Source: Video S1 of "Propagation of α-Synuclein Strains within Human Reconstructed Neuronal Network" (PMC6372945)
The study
The authors grow cortical neurons from a healthy donor's induced pluripotent stem cells in microfluidic chips. Asymmetric microchannels let axons grow one way, from a proximal to a distal chamber. They add two structurally different assemblies of human α-synuclein, called fibrils and ribbons, and examine how the neurons handle them.

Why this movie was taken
To look at labelled assemblies in axons. Networks about 30 days old, with no disease mutation, were given Atto-550-labelled ribbons in the proximal chamber only. The live field is in the distal chamber, at the microchannel exit. Red is presumably the Atto-550 label on the added α-synuclein; grey is presumably a transmitted-light image of the cells. Single panel with black side borders. The printed clock runs from 0 to 99 s; scale bar 50 µm. Time since exposure is not stated for this movie.

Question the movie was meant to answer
What, if anything, does the red signal do over time, and where in the field?

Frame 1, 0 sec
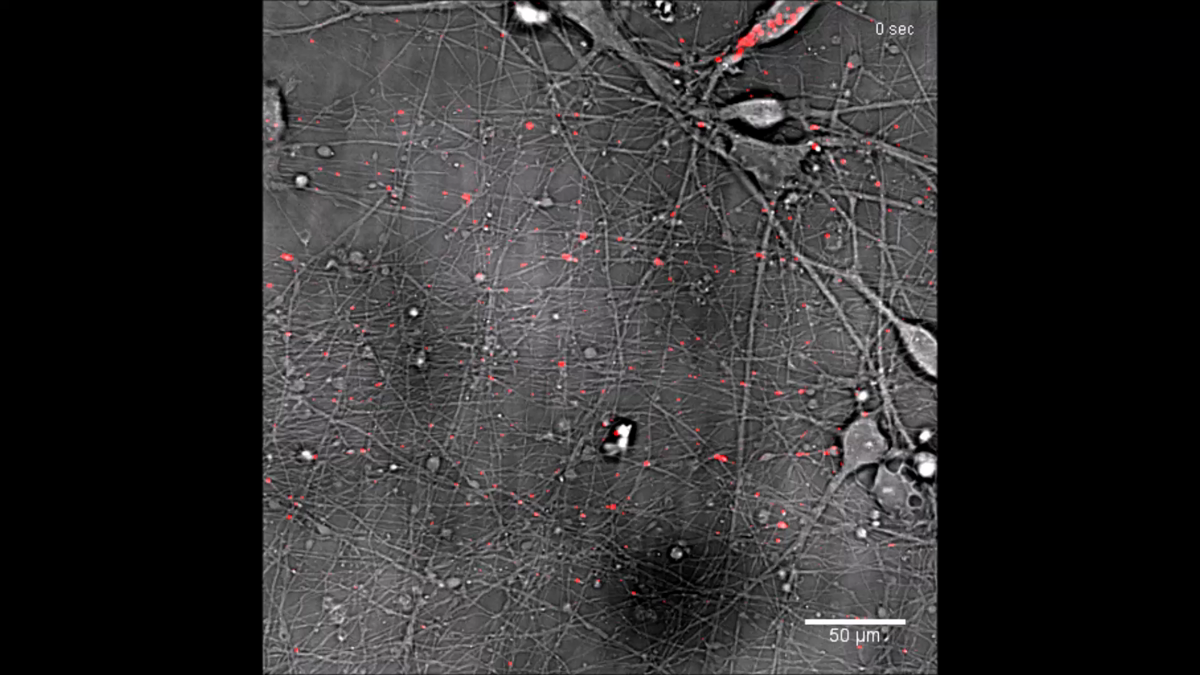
Human cortical neurons have woven a dense mat of thin neurites at the microchannel exit, with a few distal-chamber cell bodies sending out thicker processes among them. Many of the fine fibres are probably axons of proximal neurons, since the channels favour growth in this direction, but shape alone cannot separate them from the local cells' own neurites. In axons generally, kinesins carry membrane-bound cargo along microtubules away from the soma and dynein carries it back. Neurons are known to endocytose α-synuclein assemblies, largely into endosomes and lysosomes, which these motors can move. The recording asks whether Atto-550-labelled ribbons, given only to the proximal chamber, behave as such cargo.

The label is already in the distal chamber, as scattered discrete puncta, many lying on or beside neurites. That fits packaging into vesicles or clusters, although no membrane marker confirms it, and some puncta may sit on the cell surface or the substrate. One elongated cell body is packed with puncta while its neighbours hold few or none. It may have taken up ribbons released by axons, but leakage through the channels or labelled debris remains possible. A single frame cannot show which puncta move, or which way.

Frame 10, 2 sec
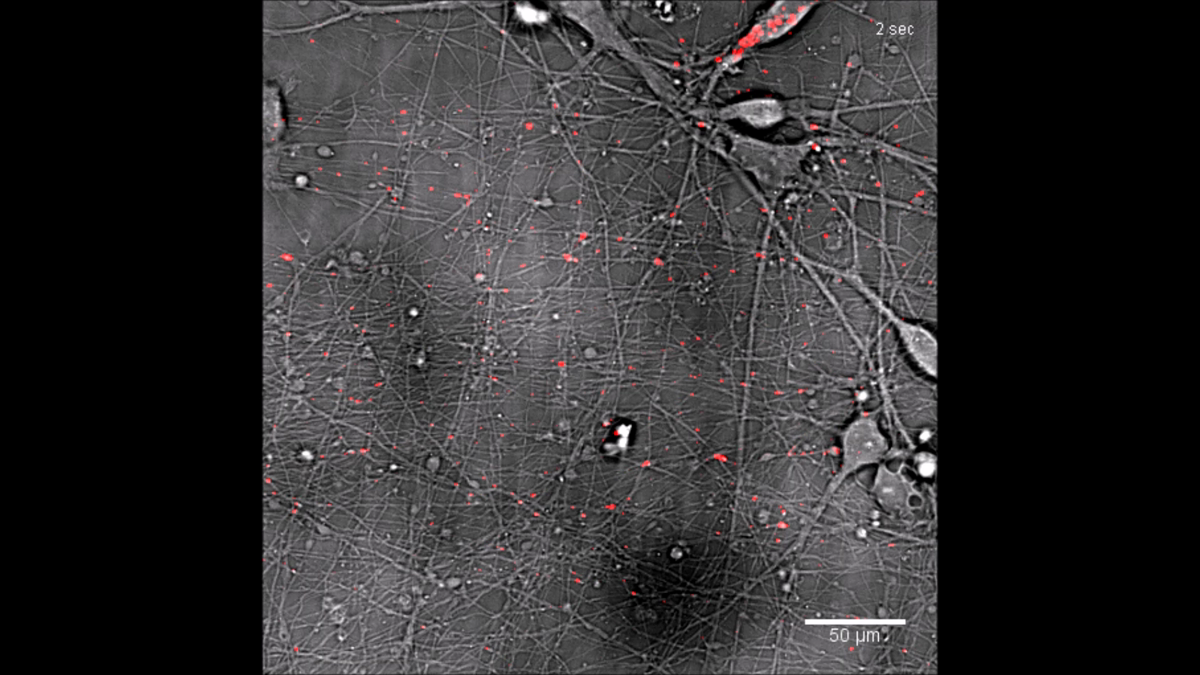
A minority of the labelled cargo is probably being carried along neurites by microtubule motors, while most stays put: about four in five puncta shift less than 1.5 µm in these two seconds, which fits docked or stalled organelles, or assemblies stuck to the surface. Beside a distal cell body, a string of label along a thin neurite extends several micrometres away from the soma, advancing stepwise in one direction. Size does not decide which cargo moves. In the upper mat, one of the brightest puncta leaves a parked cluster and advances about 5 µm along a fibre, with a smaller one ahead of it.

Micrometre-per-second movement along a neurite is within the range known for kinesin- and dynein-driven vesicles, and is hard to explain by free diffusion. The neurite may belong to that cell or simply pass it, so the motion cannot yet be called anterograde or retrograde. Only the label can report change here, because the cells and neurites are shown as one unchanging transmitted-light picture. The heavily loaded cell keeps its packed puncta, with no visible gain or loss.

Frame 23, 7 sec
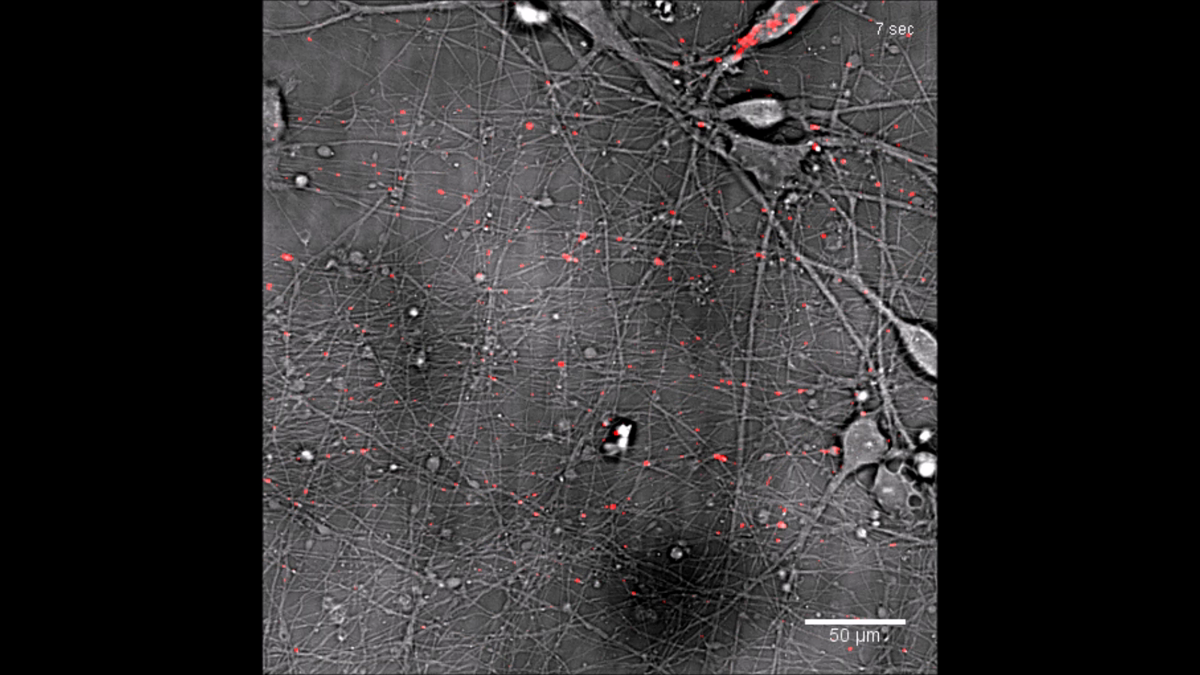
A minority of the labelled cargo is running along neurites while most puncta stay put, which supports motor-driven transport. Near the most distal process, one punctum advances in the same direction at nearly every step, covering about 20 µm. Beside the distal cell body, the string of label thins, and an elongated punctum, probably from its outer end, heads away from the soma along an oblique fibre at several micrometres per second. These speeds are at the fast end for vesicles on microtubules and far beyond diffusion of large assemblies. Its length may partly be motion blur.

Bright cargo moves too, more slowly. The large upper-mat punctum that left its cluster gains another 9 µm at about 2 µm/s, away from the distal somata, while its former neighbours remain. Some puncta elsewhere move in the opposite direction. That could reflect both kinesin and dynein at work, or simply axons of opposite orientation, since origins are untraced. Most other large puncta and the packed cell show no clear net change.

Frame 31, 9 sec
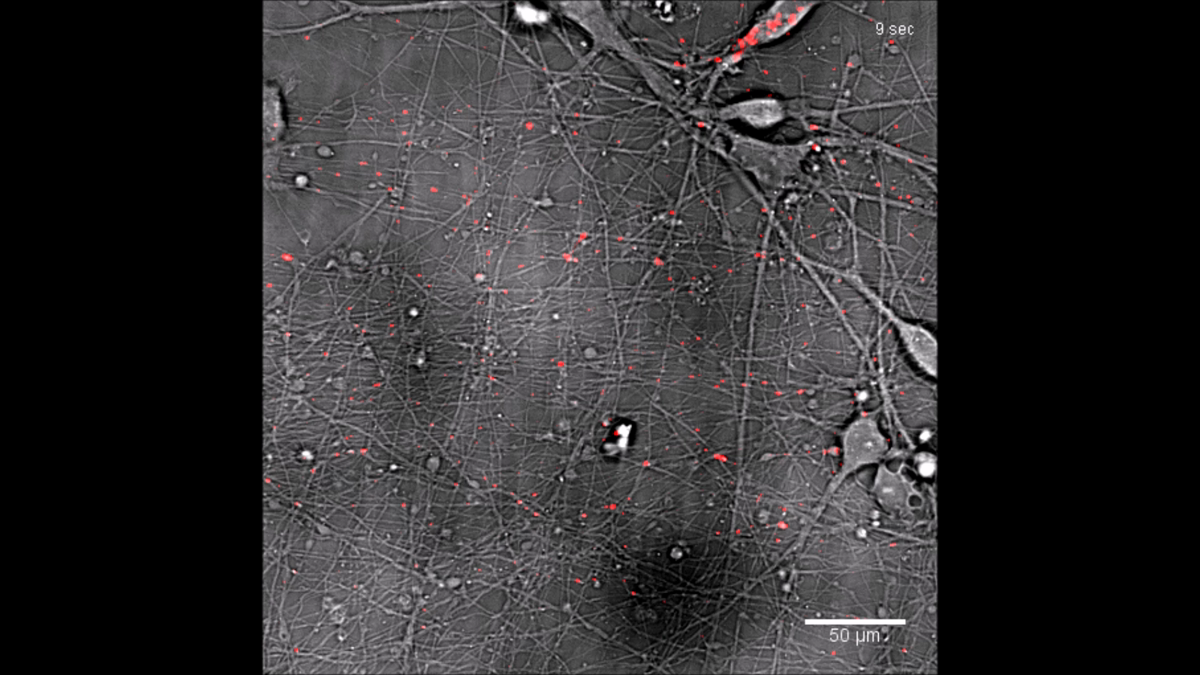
Labelled cargo keeps moving on several neurites at once, each punctum holding its own direction and pace, as expected of motor-driven transport on separate microtubule tracks. One punctum slides off the process of the most distal neuron at a steady step, covering about 15 µm. Its path cuts across the process, so it is probably riding a thin crossing axon rather than that cell's own neurite. The elongated punctum continues away from the other distal soma, roughly 10 µm further along its oblique fibre, while a rounder one higher up covers only about 5 µm.

Where fine fibres cross a thick neurite, a small punctum separates from a cluster and runs on toward the distal cells, opposite to those three, while a neighbour stays. Mixed directions still cannot be assigned to kinesin or dynein without fibre polarity. Different speeds could reflect motor type, pauses or load. The large upper-mat punctum continues at about 1.5 µm/s, while most other large puncta and the packed cell show no net change.

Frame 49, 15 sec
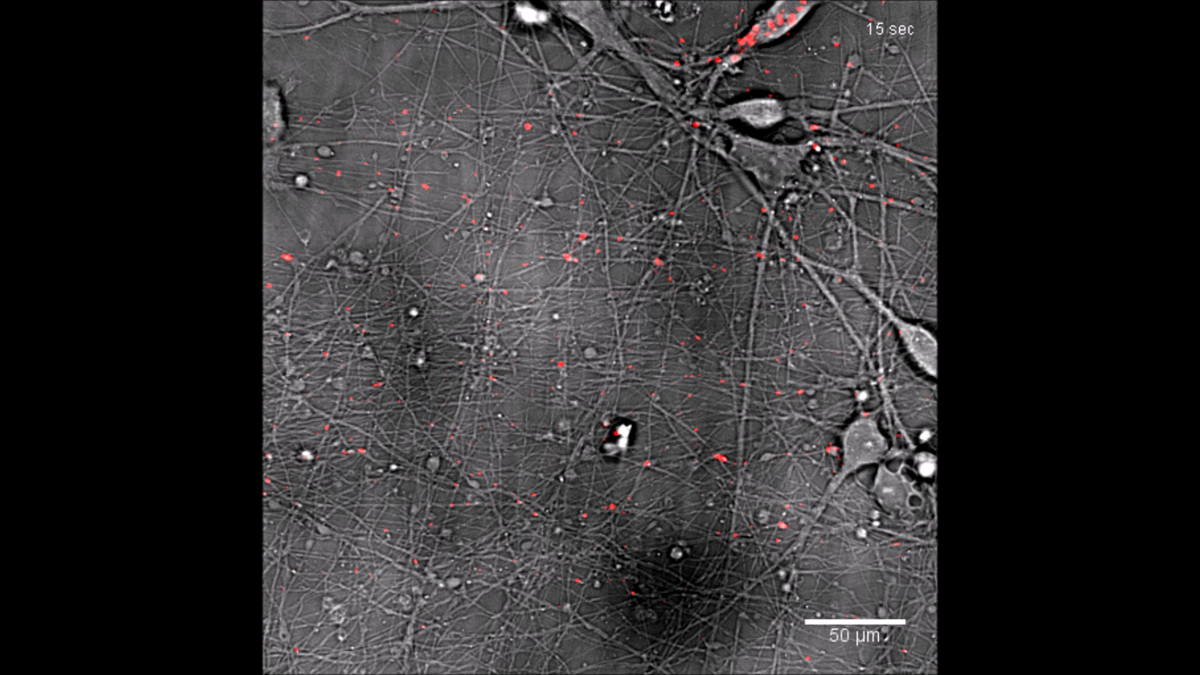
Some of the brighter labelled cargo is creeping, so slow movement and docking are hard to tell apart over a few seconds. The large upper-mat punctum, well away from the cell bodies, slows to under 1 µm/s for much of the interval and drifts only about 4 µm in six seconds. Another, where processes meet beside the distal somata, moves 2-3 µm. Both advance gradually in one direction, which fits slow motor-driven transport of larger endosomes or lysosomes, perhaps held back by tethering or opposing motors.

Faster cargo continues on other fibres. Below the most distal neuron, a punctum travels roughly 13 µm. Between the distal cell bodies, another barely moves for two seconds, then covers about 8 µm with a pause, the stop-and-go pattern known for axonal organelles. All four head away from the distal somata; they could share fibre polarity, but anterograde or retrograde remains unassignable. Many puncta stay fixed, and the loaded cell's puncta shift slightly without clear gain or loss.

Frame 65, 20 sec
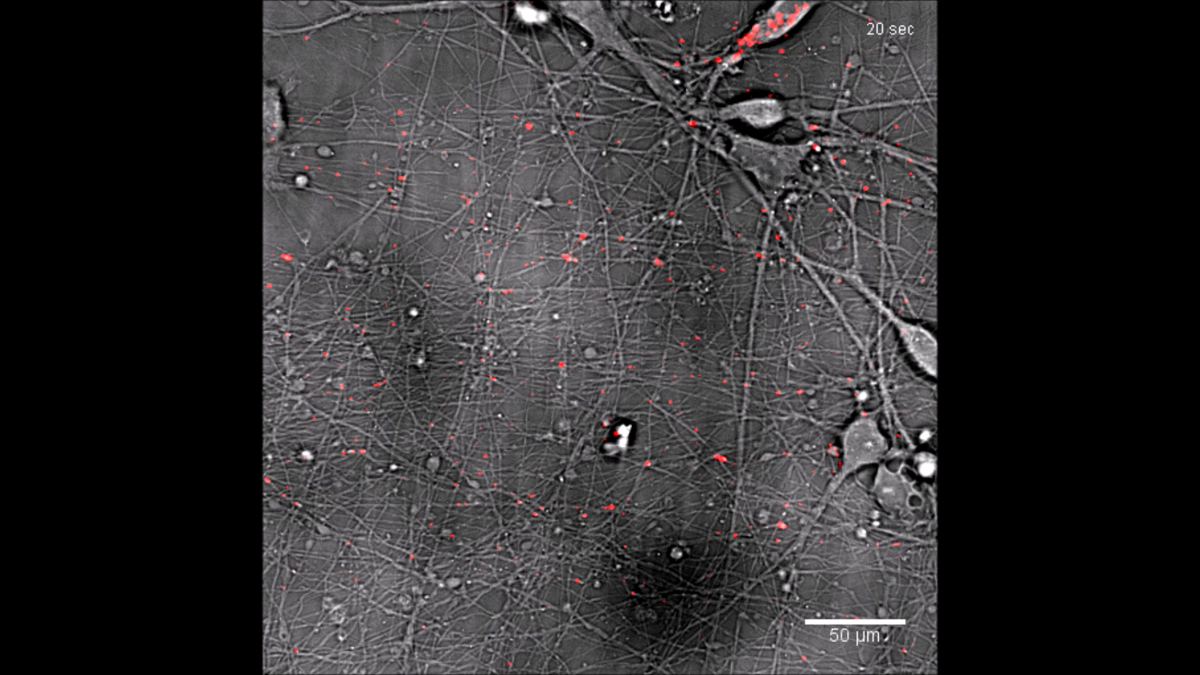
A bright labelled punctum in the upper mat switches from slow to fast movement, so "slow" and "fast" cargo may not be separate populations. After its creep, it speeds up from the start of this interval and covers roughly 13 µm away from the distal somata at 2-3 µm/s, passing over a thick crossing neurite near a fixed spot. Such a switch fits release from a tether, or one motor team winning a tug-of-war. That it does not divert at the crossing suggests it stays on its own axon.

Lower in the mat, a smaller punctum appears to travel about 20 µm on a steep path across most fibres, so traffic is not confined to one fibre orientation. The punctum where processes meet beside the distal somata keeps creeping, by only 1-2 µm. Many bright puncta still hold position, probably docked or stuck. In the packed cell, puncta rearrange slightly with no clear gain or loss, so any exchange with these axons remains unseen.

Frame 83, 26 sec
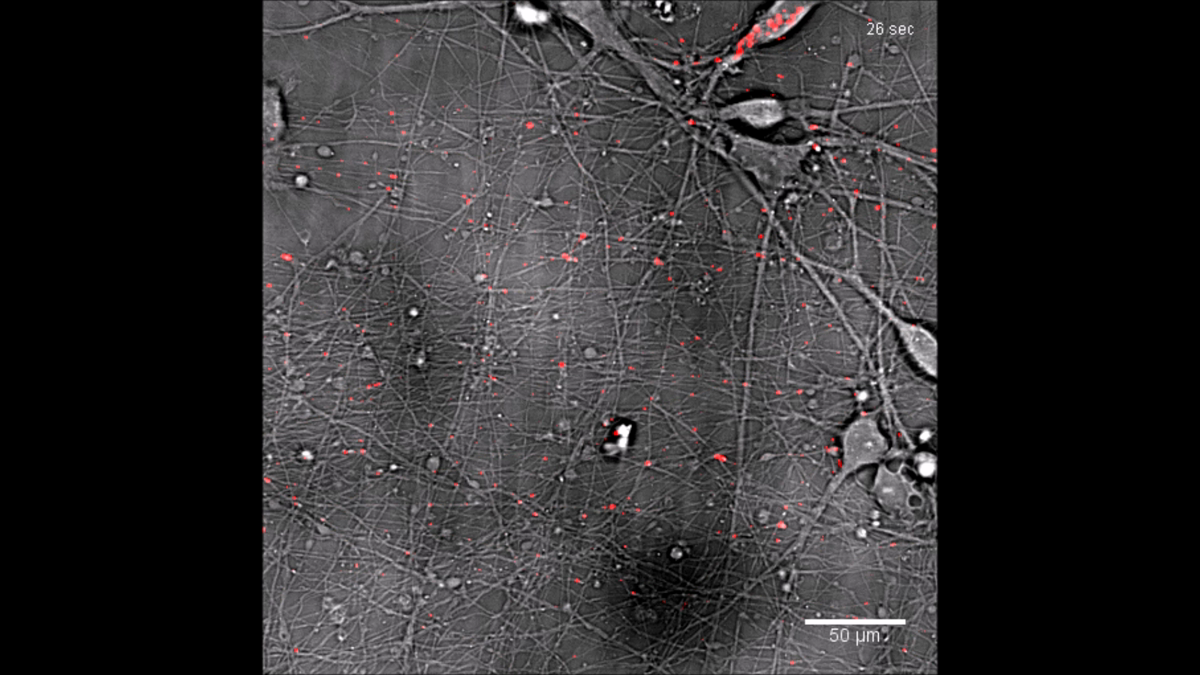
Several bright labelled puncta around the distal somata switch from near-rest to directed movement. This strengthens the view that stalled and running cargo are often the same organelles at different moments. Where thick processes meet below the somata, one punctum holds for about a second, creeps, then travels roughly 9 µm in all, with a brief stall near 24-25 seconds. Two others among the processes farther along each shift about 5 µm, and one of them moves mostly in the second half.

All three head away from the nearby distal cell bodies, toward the mat. Their starts are staggered, which argues against shared drift or flow and fits separate motor teams overcoming tethers or opposing motors. The common direction probably reflects bundled fibres of similar polarity, but it still cannot be named anterograde or retrograde.

Many bright puncta in the mat stay fixed. A punctum appears along a process near the packed cell's tip, but its origin cannot be traced, and the cell itself shows no clear loss.

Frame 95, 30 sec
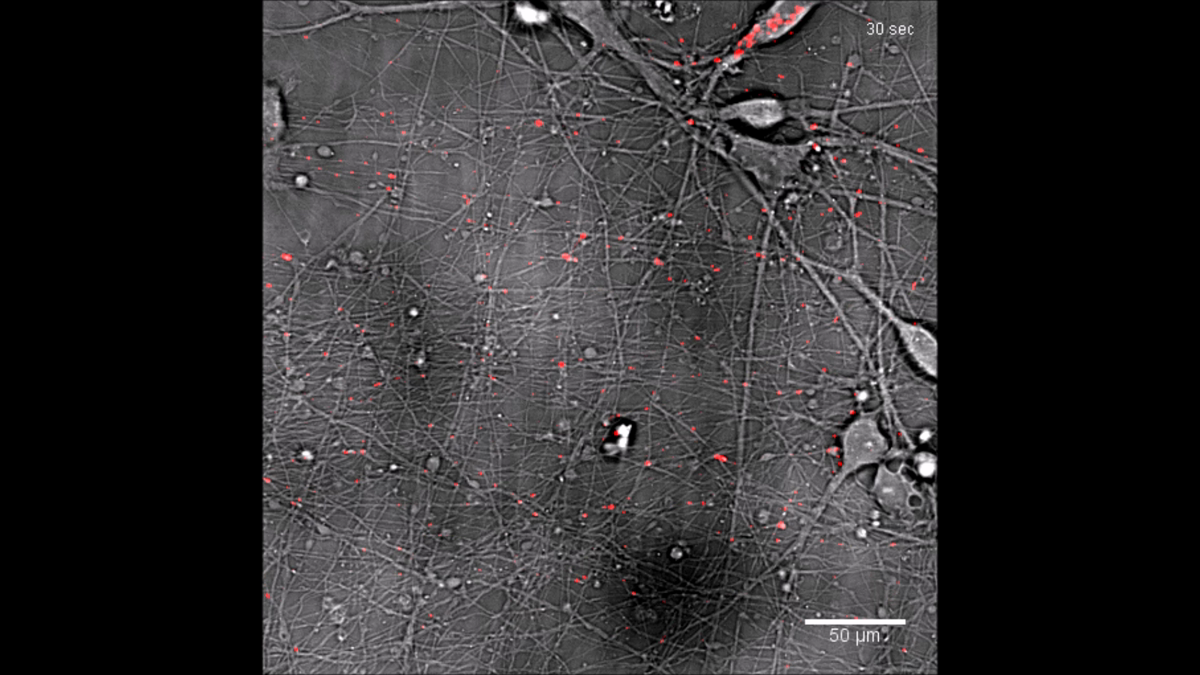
Labelled cargo stays in stop-and-go transport, now with clear opposing directions among bright puncta. In the upper mat, one rests for about two seconds, then moves roughly 5 µm toward the distal somata. Others head the opposite way. The one where thick processes meet below the somata creeps on by another 5 µm or so, and one farther along covers about 10 µm at a fairly steady pace. Drift or flow would not move them in opposite directions. Oppositely oriented axons or different motors could, and the two remain inseparable here.

Beside that steady runner, a neighbour shifts barely 1-2 µm the other way, suggesting a separate track or motor state. At the edge of the most distal neuron's soma, a punctum holds for about two seconds, then leaves at 2-3 µm/s and covers about 6 µm. It could be riding a crossing axon or be inside that cell.

Many large puncta in the mat stay fixed, and the packed cell shows only slight rearrangement.

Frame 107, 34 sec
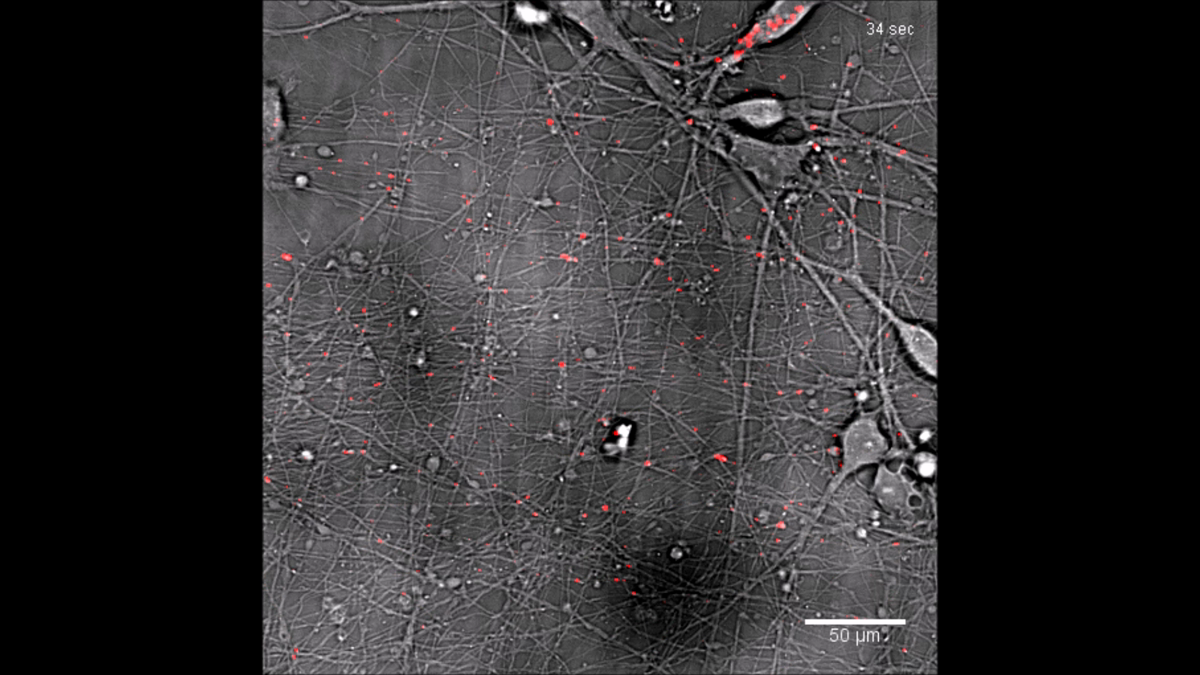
Labelled cargo keeps running both toward and away from the distal somata, so the shared outward direction seen earlier looks like a local pattern rather than a rule. Along a thick process beside the paired distal cell bodies, a bright punctum advances toward them at nearly every step, covering about 9 µm at roughly 2 µm/s. Such steadiness fits one motor team pulling with little opposition.

The upper-mat punctum that had turned toward the somata behaves differently. It covers about 6 µm, mostly in the first two seconds, then halts close to a crossing oblique neurite. Crowding or a tether there could hold it, but a chance pause is equally possible.

The punctum at the edge of the most distal neuron appears to continue away from that soma for roughly 13 µm, which favours a crossing axon over cargo confined to the cell body. Many bright puncta stay fixed, and the packed cell shows no clear gain or loss.

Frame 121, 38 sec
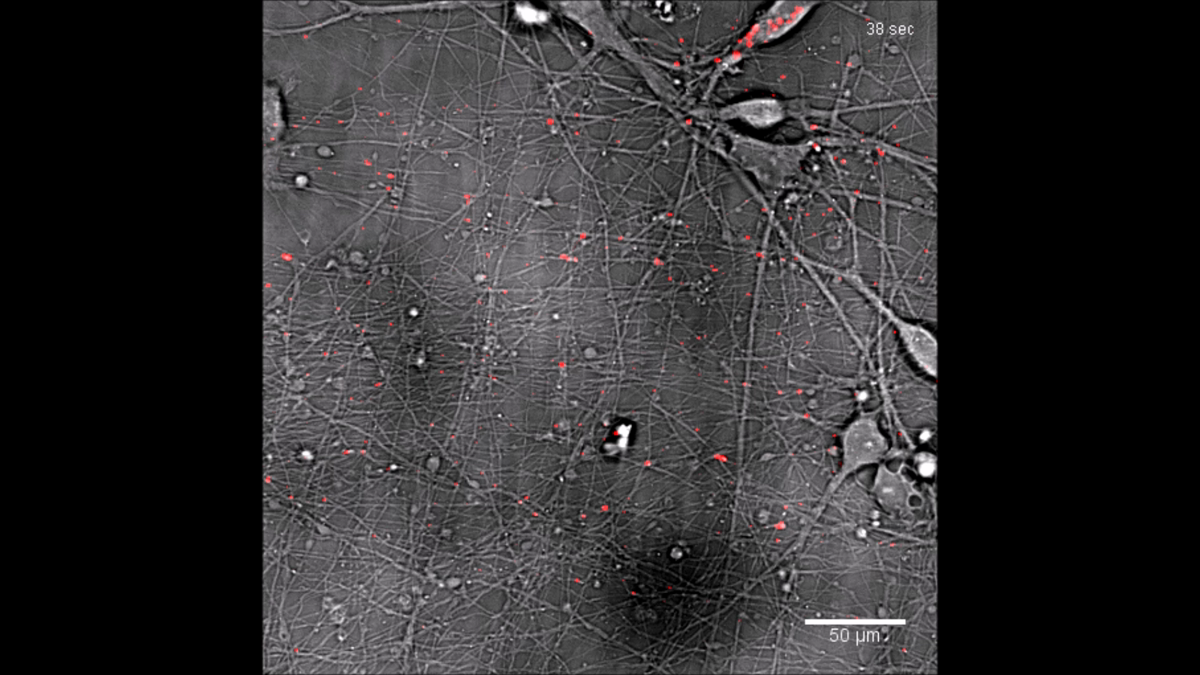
Labelled cargo now shows long, nearly uninterrupted runs, so not all of the traffic is stop-and-go. The bright punctum on the thick process beside the paired distal somata keeps advancing toward them by another 10 µm or so. That makes roughly 20 µm in one direction over eight seconds, as expected if one motor team stays engaged with little opposition.

A second bright punctum, near the most distal neuron, moves about 10 µm away from its soma at a similarly steady 2-3 µm/s. Matching pace in opposite directions means speed alone cannot tell kinesin from dynein here.

In the mat below the paired somata, a smaller punctum runs toward the distal-cell side at every step, covering about 35 µm at roughly 8 µm/s. It passes a debris cluster without stopping. Its faster pace could reflect lighter load, less tethering or a different motor, but one example cannot settle that. Many large mat puncta remain fixed, and the packed cell shows no clear gain or loss.

